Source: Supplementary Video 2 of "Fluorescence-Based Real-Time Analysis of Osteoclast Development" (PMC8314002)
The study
The authors build fluorescence assays to follow, in living primary mouse bone marrow cultures, how myeloid progenitors develop into osteoclasts, the multinucleated cells that resorb bone.

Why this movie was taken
It demonstrates time-lapse imaging with the assay called FRAMCO1.2. Bone marrow cells from two mouse strains are mixed 1:1. One carries Cre recombinase under the cathepsin K gene (Ctsk-Cre) and has no fluorescent label; the other carries the mTmG reporter, which makes membrane-targeted tdTomato (red) and switches to membrane-targeted eGFP (green) if Cre acts on it. No cell carries both at the start. Upper row (MPh): macrophage co-culture, given M-CSF only. Lower row (OC): osteoclast co-culture, given M-CSF plus RANKL. Columns: tdTomato, eGFP, merge. One image every 60 min at 37°C and 5% CO2; the printed clock (hours:minutes after RANKL addition) runs from 48:00 to 122:00. Scale bar 100 µm. Images were corrected for background bleaching.

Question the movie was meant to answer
Does green fluorescence appear in either co-culture, and if so when and in what kind of cells?

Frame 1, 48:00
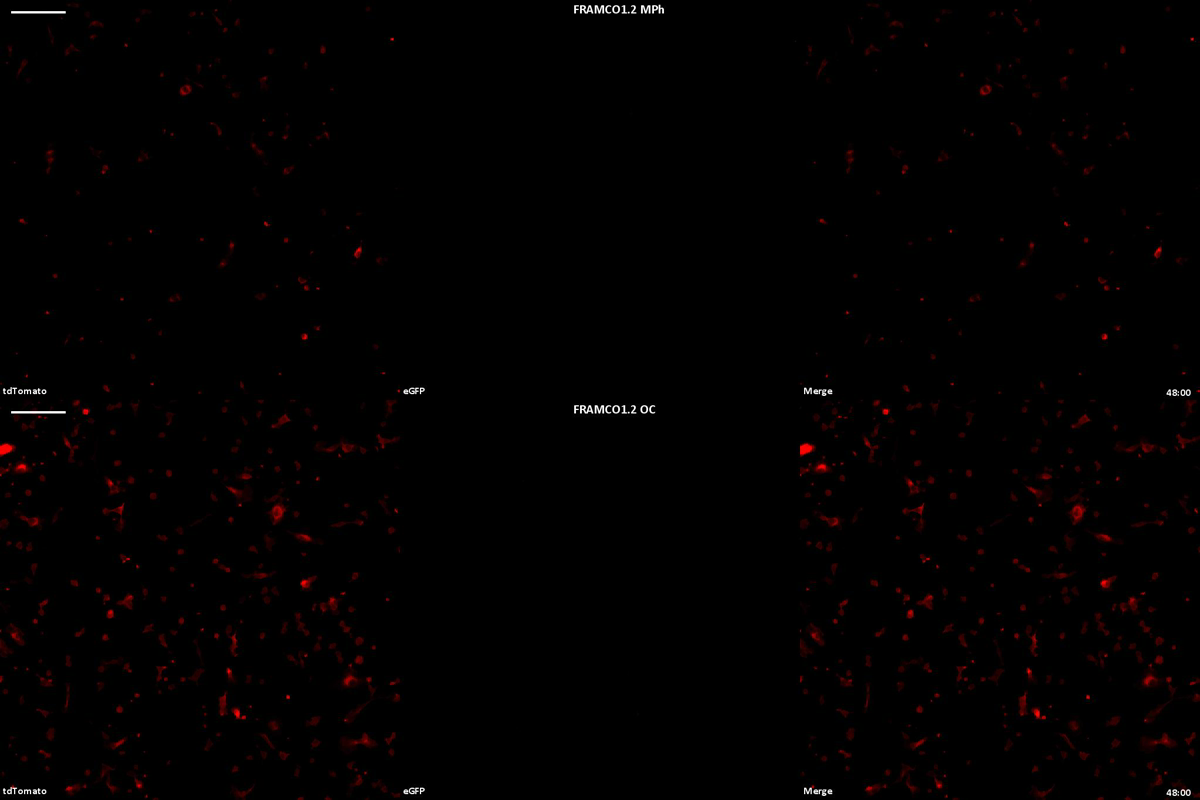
These cultures hold myeloid progenitors from mouse bone marrow, which can become macrophages or osteoclasts. From other work, M-CSF keeps them alive and dividing, while RANKL, acting through RANK and NFATc1, switches on both the fusion machinery (such as DC-STAMP) and bone-resorbing genes, including cathepsin K. Here Cre and its target start in different cells, so eGFP should require a Ctsk-Cre cell and an mTmG cell to share cytoplasm, the Ctsk locus to be active, and Cre to reach and recombine a reporter nucleus. Green therefore reports fusion plus osteoclast commitment, though Cre passed on by engulfment or vesicles could in principle mimic it. Fusions between two cells of the same strain stay unreported.

At 48 hours neither co-culture shows detectable eGFP, so no recombination has yet produced visible protein; earlier fusion is not excluded, because Cre and eGFP take time to accumulate. The tdTomato-labelled cells are mostly small and separate, rounded or spindle-shaped and branched, as expected of mononuclear precursors, with no obvious giant cells. Their unlabelled Ctsk-Cre partners presumably occupy the dark gaps. More labelled cells, many brighter, are visible with RANKL than with M-CSF alone, but one field each cannot separate a RANKL effect from uneven seeding.

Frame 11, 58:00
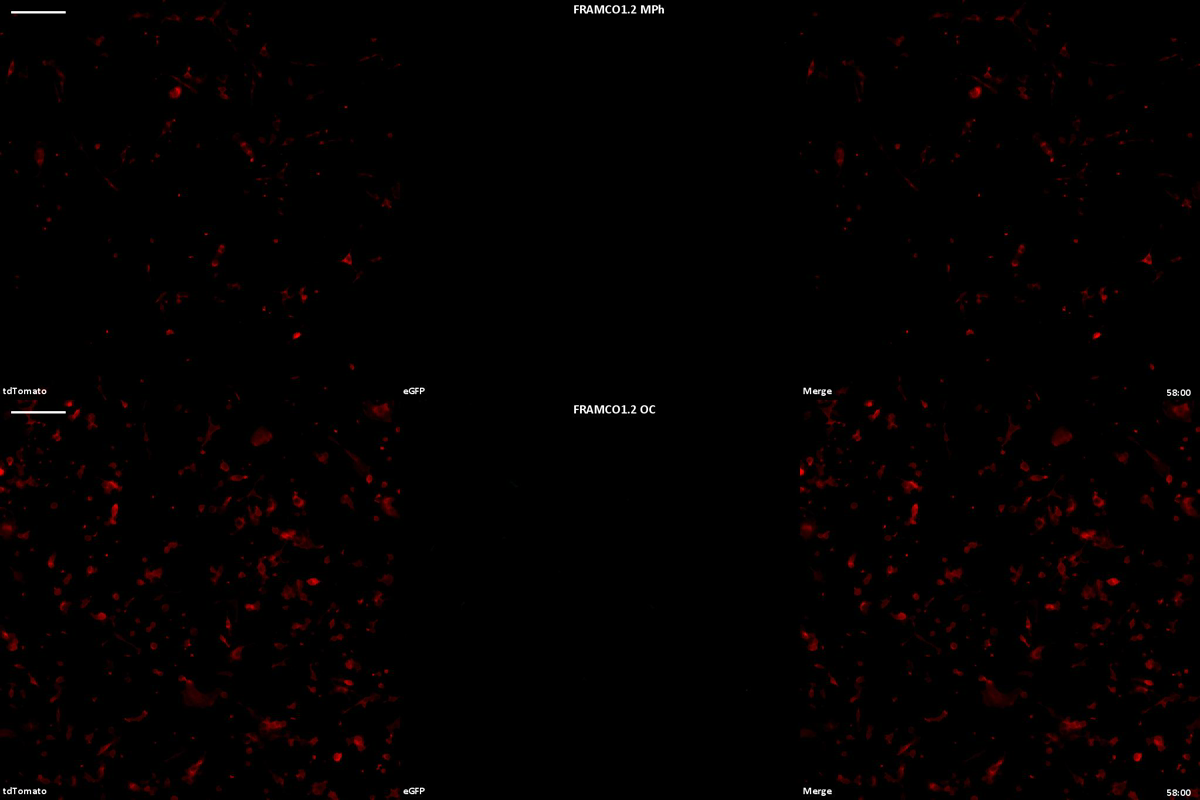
The RANKL-treated progenitors are probably entering early fusion, but without a clear reporter switch yet. A few broad, flat tdTomato cells, roughly 40 to 70 µm across, now lie among the small precursors; similar broad cells were already present several hours earlier, so this is a gradual trend. Their membrane label is dimmer than that of compact neighbours. That would fit dilution of tdTomato by fusion with unlabelled Ctsk-Cre cells, but flattening alone also thins the signal, and without a nuclear marker they could be well-spread single macrophages.

Most labelled cells change shape and position from hour to hour, as motile precursors do, which would help partners meet. With M-CSF alone, cells also move and elongate but stay small and sparse.

eGFP remains absent with M-CSF and at most borderline with RANKL, too weak to call recombination. If hybrids have formed, Cre expression, recombination and eGFP accumulation would still lag behind.

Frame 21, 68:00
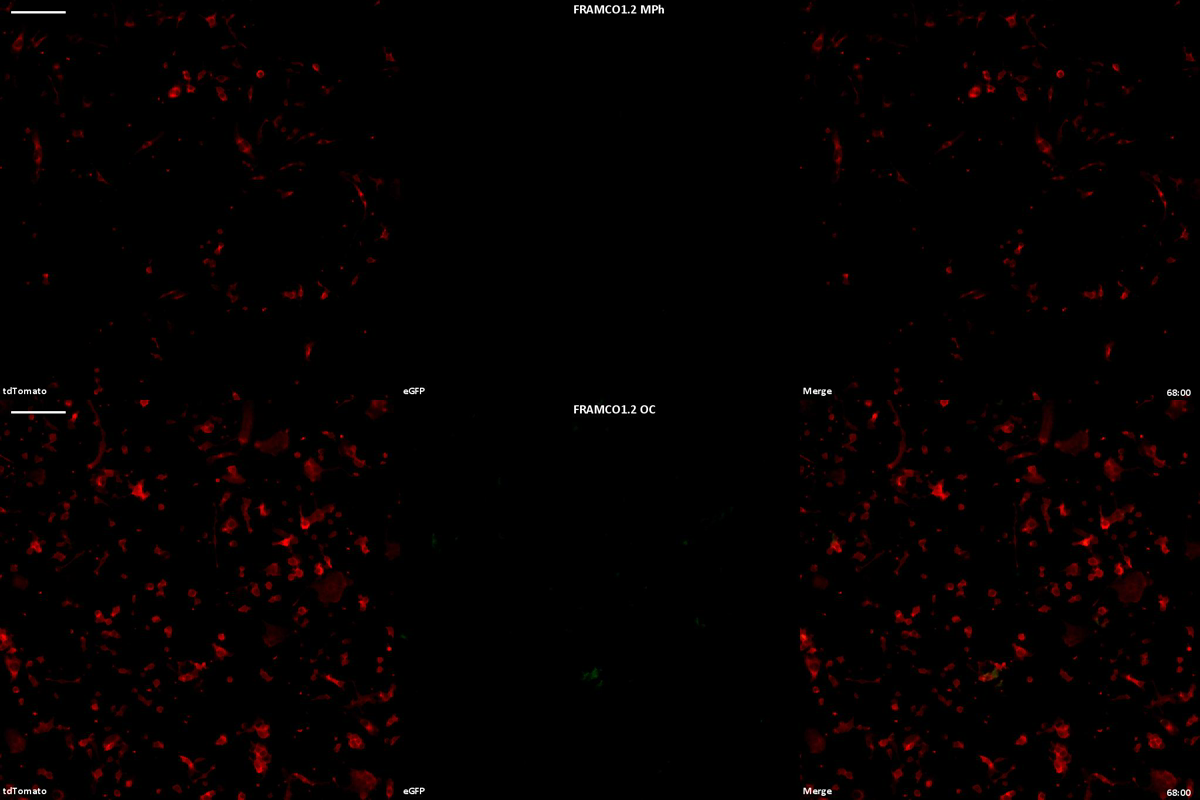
At least one cell in the RANKL culture has now switched its reporter, the first clear sign that Cre from one strain has reached an mTmG nucleus of the other. eGFP emerges around 60–61 h, brightens by about 63 h and persists more faintly at 68 h. It arises where one of the broad, dim tdTomato cells lay at 58 h, which supports reading that cell as an early hybrid whose fusion preceded the signal by hours. At 64–66 h two adjacent rounded, label-poor profiles stand out inside it, probably nuclei, which further supports fusion. It shows both labels, as expected if older tdTomato persists or some reporter nuclei remain unrecombined. The cell has already contracted by 63 h; from 67 h it breaks into patches while compact, tdTomato-rich cells crowd against it, which suggests damage or death more than simple retraction.

A few other eGFP traces are too faint to call. More broad, dim tdTomato cells have appeared with RANKL, so spreading and probably fusion are outpacing the reporter.

With M-CSF alone, cells elongate and move but none shows eGFP. That fits a RANKL requirement, though fewer labelled cells there also means fewer chances to detect it.

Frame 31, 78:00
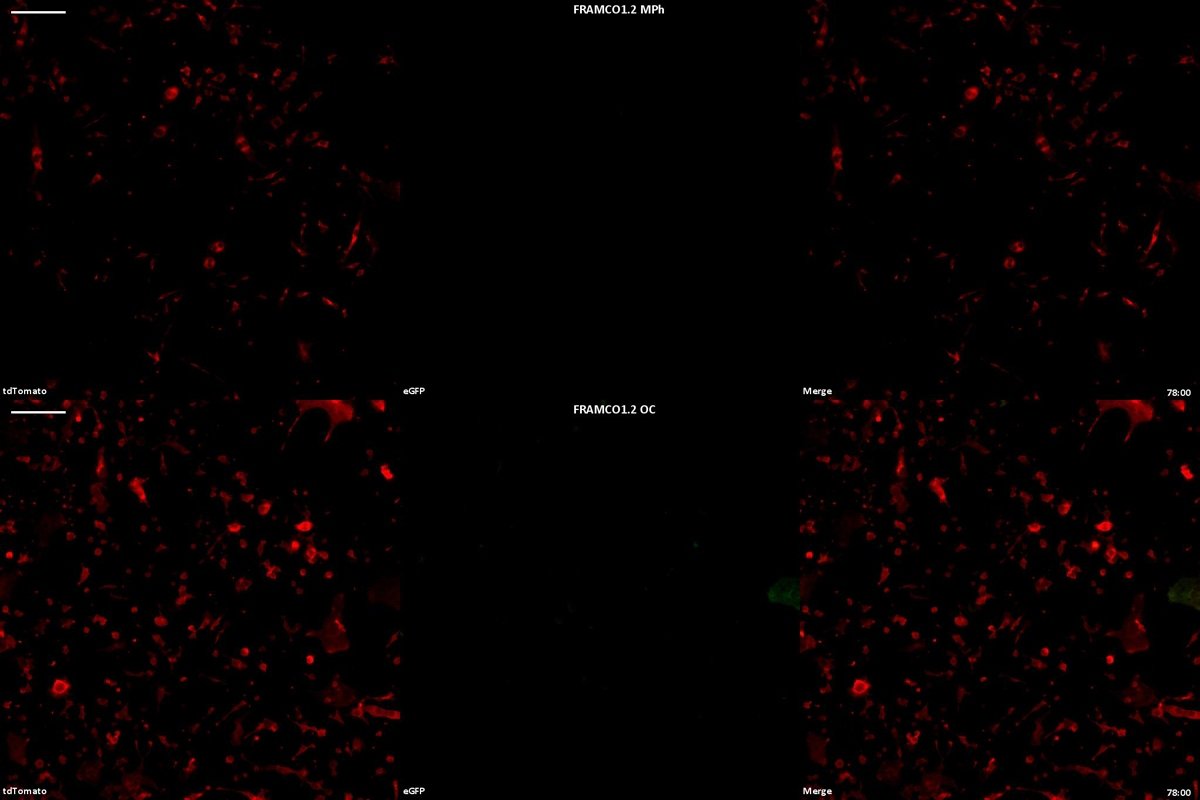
A second cell in the RANKL culture has switched its reporter, so Cre transfer and recombination were not a one-off. Faint eGFP near this cell at 68 h, which I left uncalled, was probably its onset; the signal is clear by 71 h and strong by 73–76 h. The cell keeps tdTomato alongside eGFP, elongates, crawls to the field's edge and is flattened and dimmer at 78 h, partly out of view. The first eGFP cell lost its signal by 70 h, probably by dying or detaching rather than reversing recombination, which is permanent.

Two broad tdTomato cells meet, appear joined as a dumbbell at 71 h, and give way to one large cell by 72 h. It brightens as it compacts into a fan by 75 h, trails retraction fibres and is crossing the field's edge at 78 h. This is probably fusion, yet it lacks eGFP: both partners may be mTmG cells, or Cre may still be too scarce.

With M-CSF alone, cells remain small and eGFP-negative.

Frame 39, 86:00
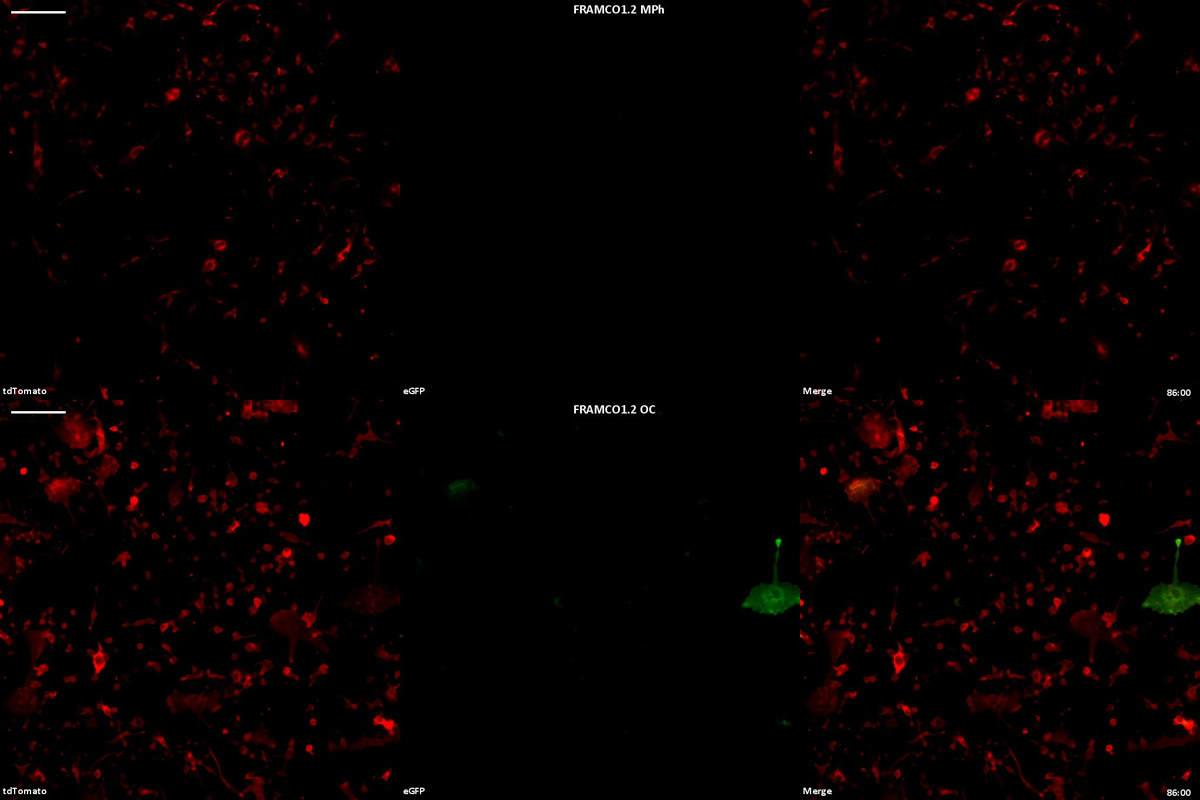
The second hybrid is now making eGFP in earnest, so its dimming at 78 h was spreading and partial exit, not loss of expression. Between 81 and 86 h its total eGFP rises by about half while its total tdTomato hardly changes, shifting the merge toward eGFP. This fits new synthesis from recombined nuclei; dilution alone would not add eGFP. At 79–83 h two or three rounded, label-poor profiles lie together in its centre, probably nuclei. The cell is motile: it draws out a bright-tipped arm by 83–85 h, and by 86 h its broad body remains joined to that tip by a thin tether of roughly 80 µm, probably a retracting tail.

A third cell in the RANKL culture switches around 81–82 h and strengthens by 86 h while migrating over 100 µm. It is broad and still rich in tdTomato, so it probably recombined recently. Other broad tdTomato cells nearby lack clear eGFP, so large size alone does not trigger the reporter. A small, stationary crescent under 30 µm long also carries eGFP from 80 h and soon loses most of its tdTomato; it may be a fragment or debris rather than a hybrid.

With M-CSF alone, cells stay mostly small and eGFP-negative.

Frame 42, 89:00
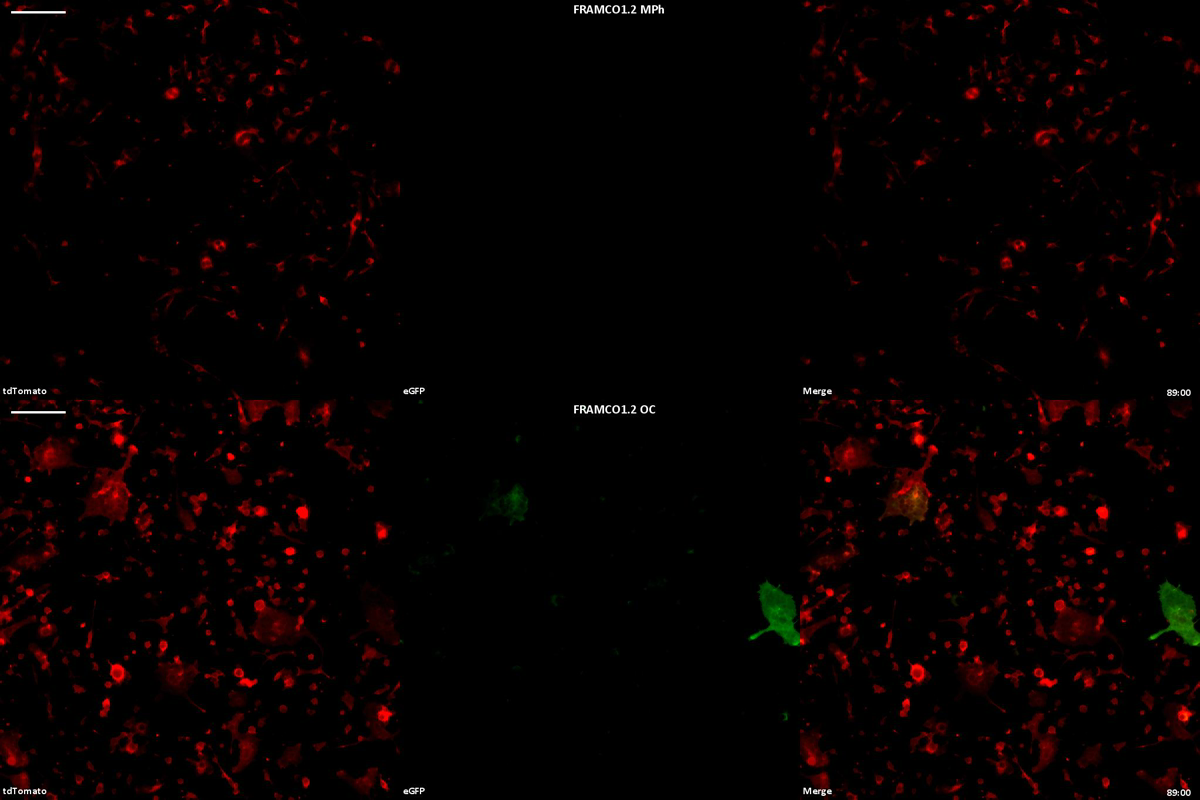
The third hybrid is probably taking on another partner. Between 86 and 88 h it closes the gap to two broad, eGFP-negative tdTomato cells. By 89 h one of them stays apart, while the other appears continuous with the hybrid as a tdTomato-rich arm on a larger body. eGFP spreads over the body but is weak or absent in the arm. That could be a recent fusion whose membranes have not yet mixed, or simply one cell overlapping another; only later mixing or separation can decide. If it is fusion, a cell already expressing cathepsin K-driven Cre, or holding its product, can keep recruiting partners.

The second hybrid pulls in its long tether, mostly gone by 88 h, supporting my reading of a retracting tail. Its body then repolarises, with a new tail by 89 h, and stays strongly eGFP-positive, so it is alive and motile.

Other broad RANKL-treated cells still lack clear eGFP, and the M-CSF culture remains eGFP-negative with small cells.

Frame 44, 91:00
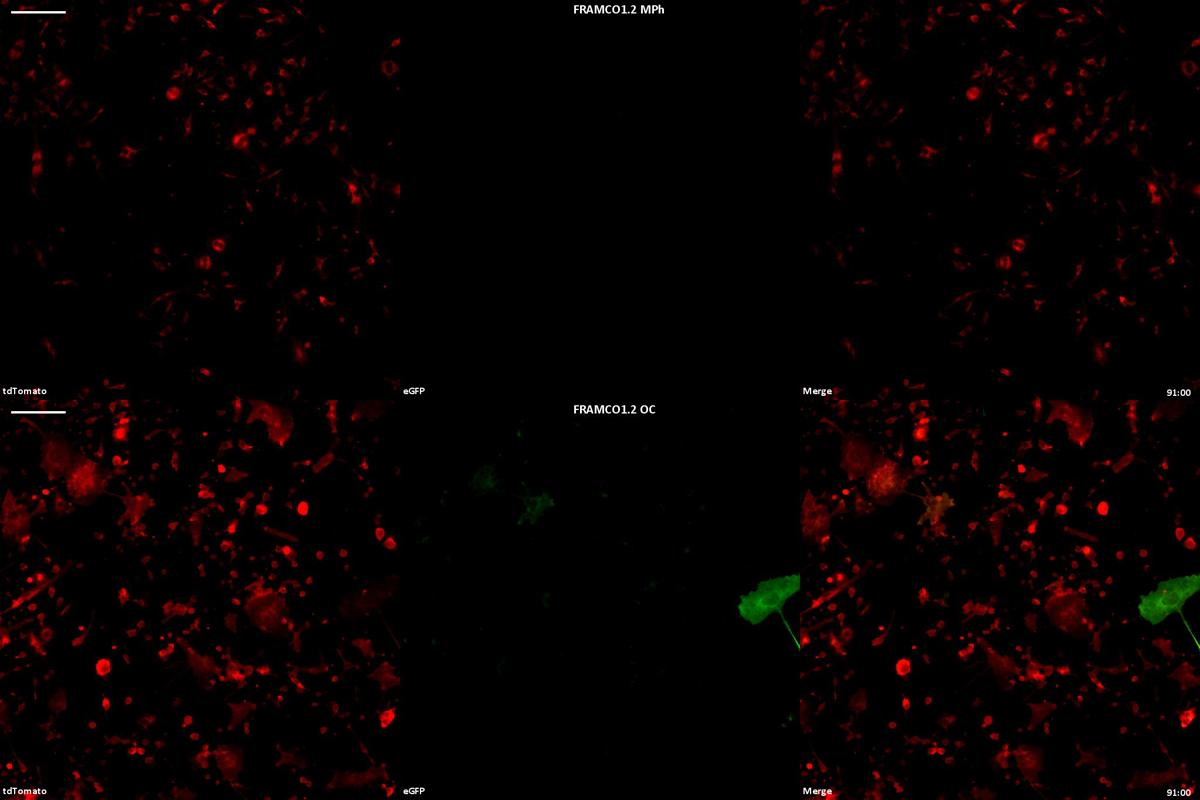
The third hybrid is dividing its material between two bodies rather than completing a fusion. At 90 h it is a dumbbell, with a tdTomato-rich body joined by a neck to the eGFP-rich one. By 91 h the bodies have drawn apart, linked only by a fine thread, so the stable fusion I suggested at 89 h is not supported. The larger, tdTomato-rich body now carries faint eGFP, which equally bright neighbours lack. A brief cytoplasmic connection followed by fission could explain this, and osteoclast fission is known from other work. Two touching cells that pulled apart, with membrane transfer or the larger cell's own early recombination, could look the same. The larger body now abuts another broad, dim tdTomato cell, but contact alone is not fusion.

The second hybrid repolarises again: its body advances into the field while its rear stretches into a long, thin tail, so it remains strongly eGFP-positive and motile.

The M-CSF cells stay small and eGFP-negative.

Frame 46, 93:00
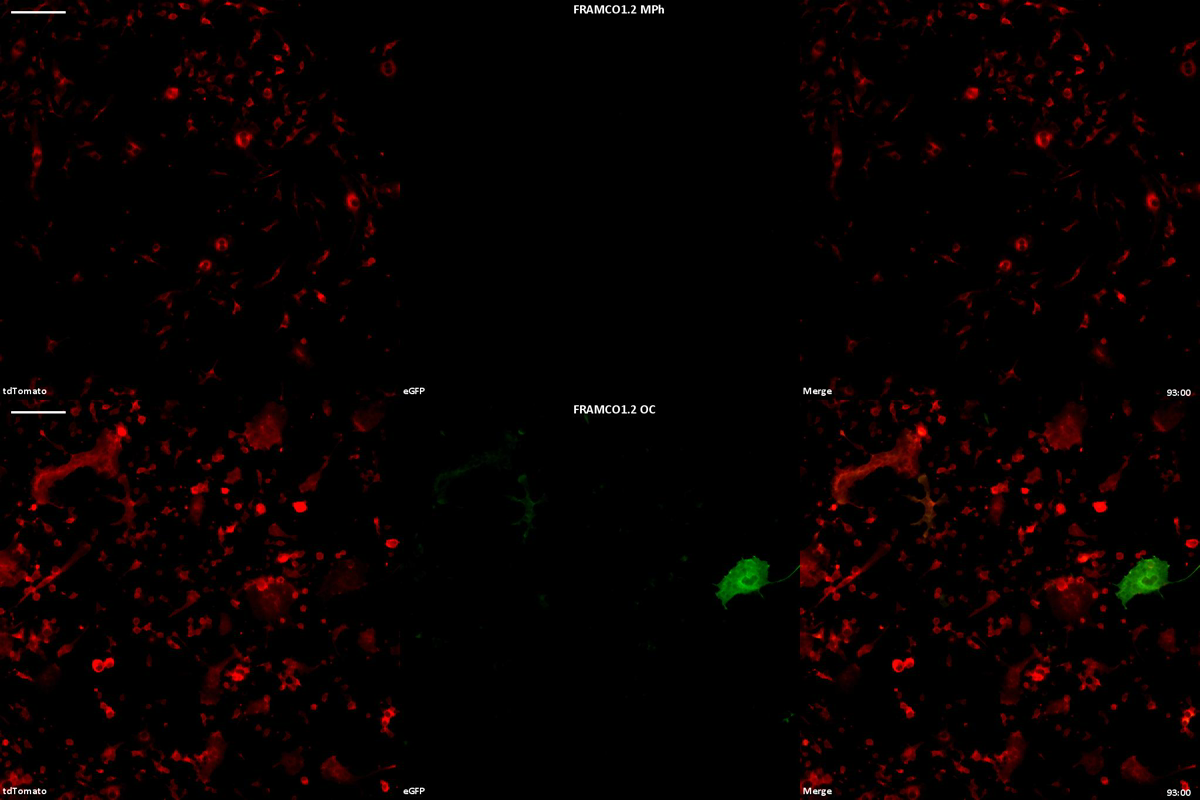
The larger, tdTomato-rich body has probably fused with the broad, dim cell it abutted at 91 h. Their boundary is gone by 92 h, and by 93 h they form one curved cell more than 200 µm long. tdTomato is fairly even along it, and faint eGFP, previously confined to the brighter partner, now extends along most of its length. Such mixing within two hours suggests shared membrane and cytoplasm rather than overlap, though nuclei are not labelled. If Cre is present, it could now reach any unrecombined reporter nuclei from the new partner.

The third hybrid no longer shows a thread to this cell and has shrunk to a thin, branched form carrying both labels, so the two remain separate for now.

The second hybrid crawls further in, withdrawing one tail while a second arm thins to a tether; eGFP stays strong. Elsewhere with RANKL, a rounded tdTomato cell becomes a touching pair, probably a precursor dividing. M-CSF cells remain eGFP-negative.

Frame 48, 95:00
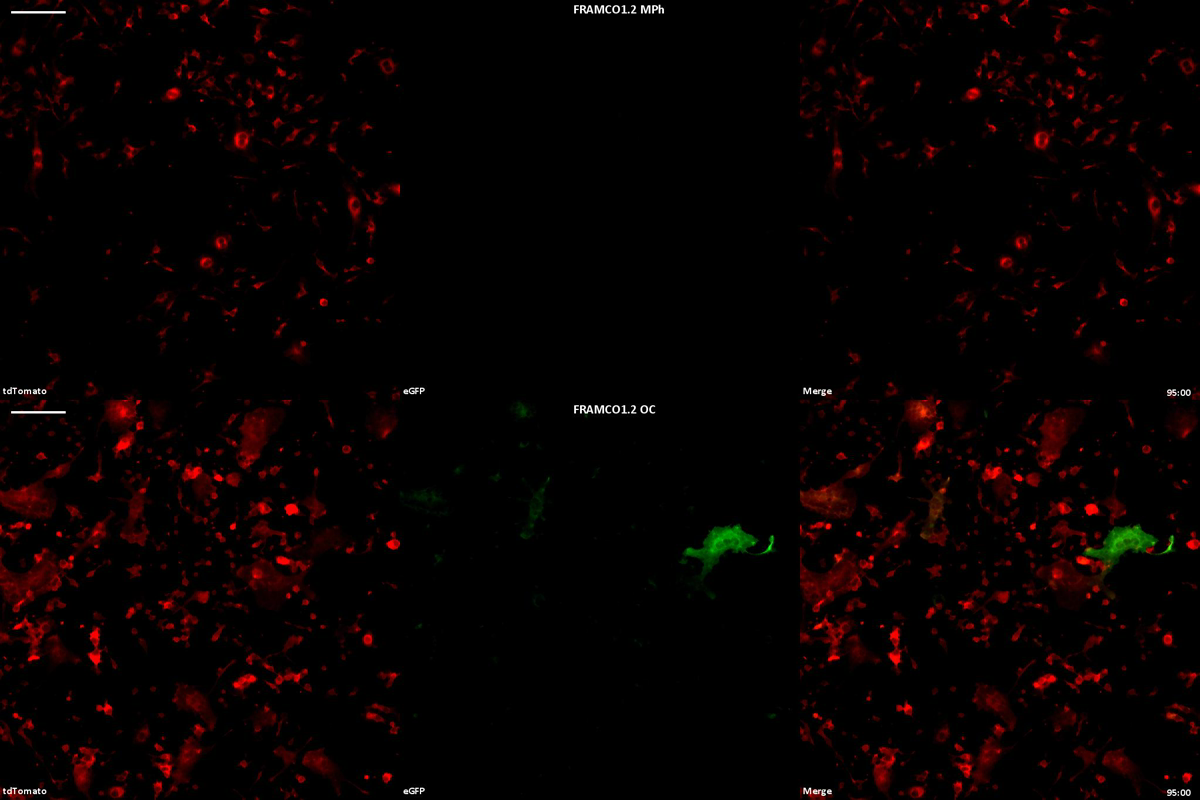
The long cell formed by 93 h has come apart again, so this was at best a transient fusion followed by fission, and my earlier note was wrong to suggest a lasting merger. By 94 h it is two rounded bodies joined by a thread roughly 100 µm long. By 95 h they lie further apart, with only a fine process still reaching between them. Both bodies now carry faint eGFP, whereas at 91 h only the brighter partner did. That favours real sharing of membrane or cytoplasm before the split, which could also seed Cre into both products, though independent recombination in the second partner would look similar.

The third hybrid broadens again from its thin, branched form and keeps both labels, so its shrinkage was a shape change and not death.

The second hybrid draws in its tail to a short, bright curl and sends weaker eGFP-positive processes onto a broad, dim tdTomato neighbour. This is contact, perhaps a prelude to fusion, but the neighbour's body shows no clear eGFP.

M-CSF cells stay small and eGFP-negative.

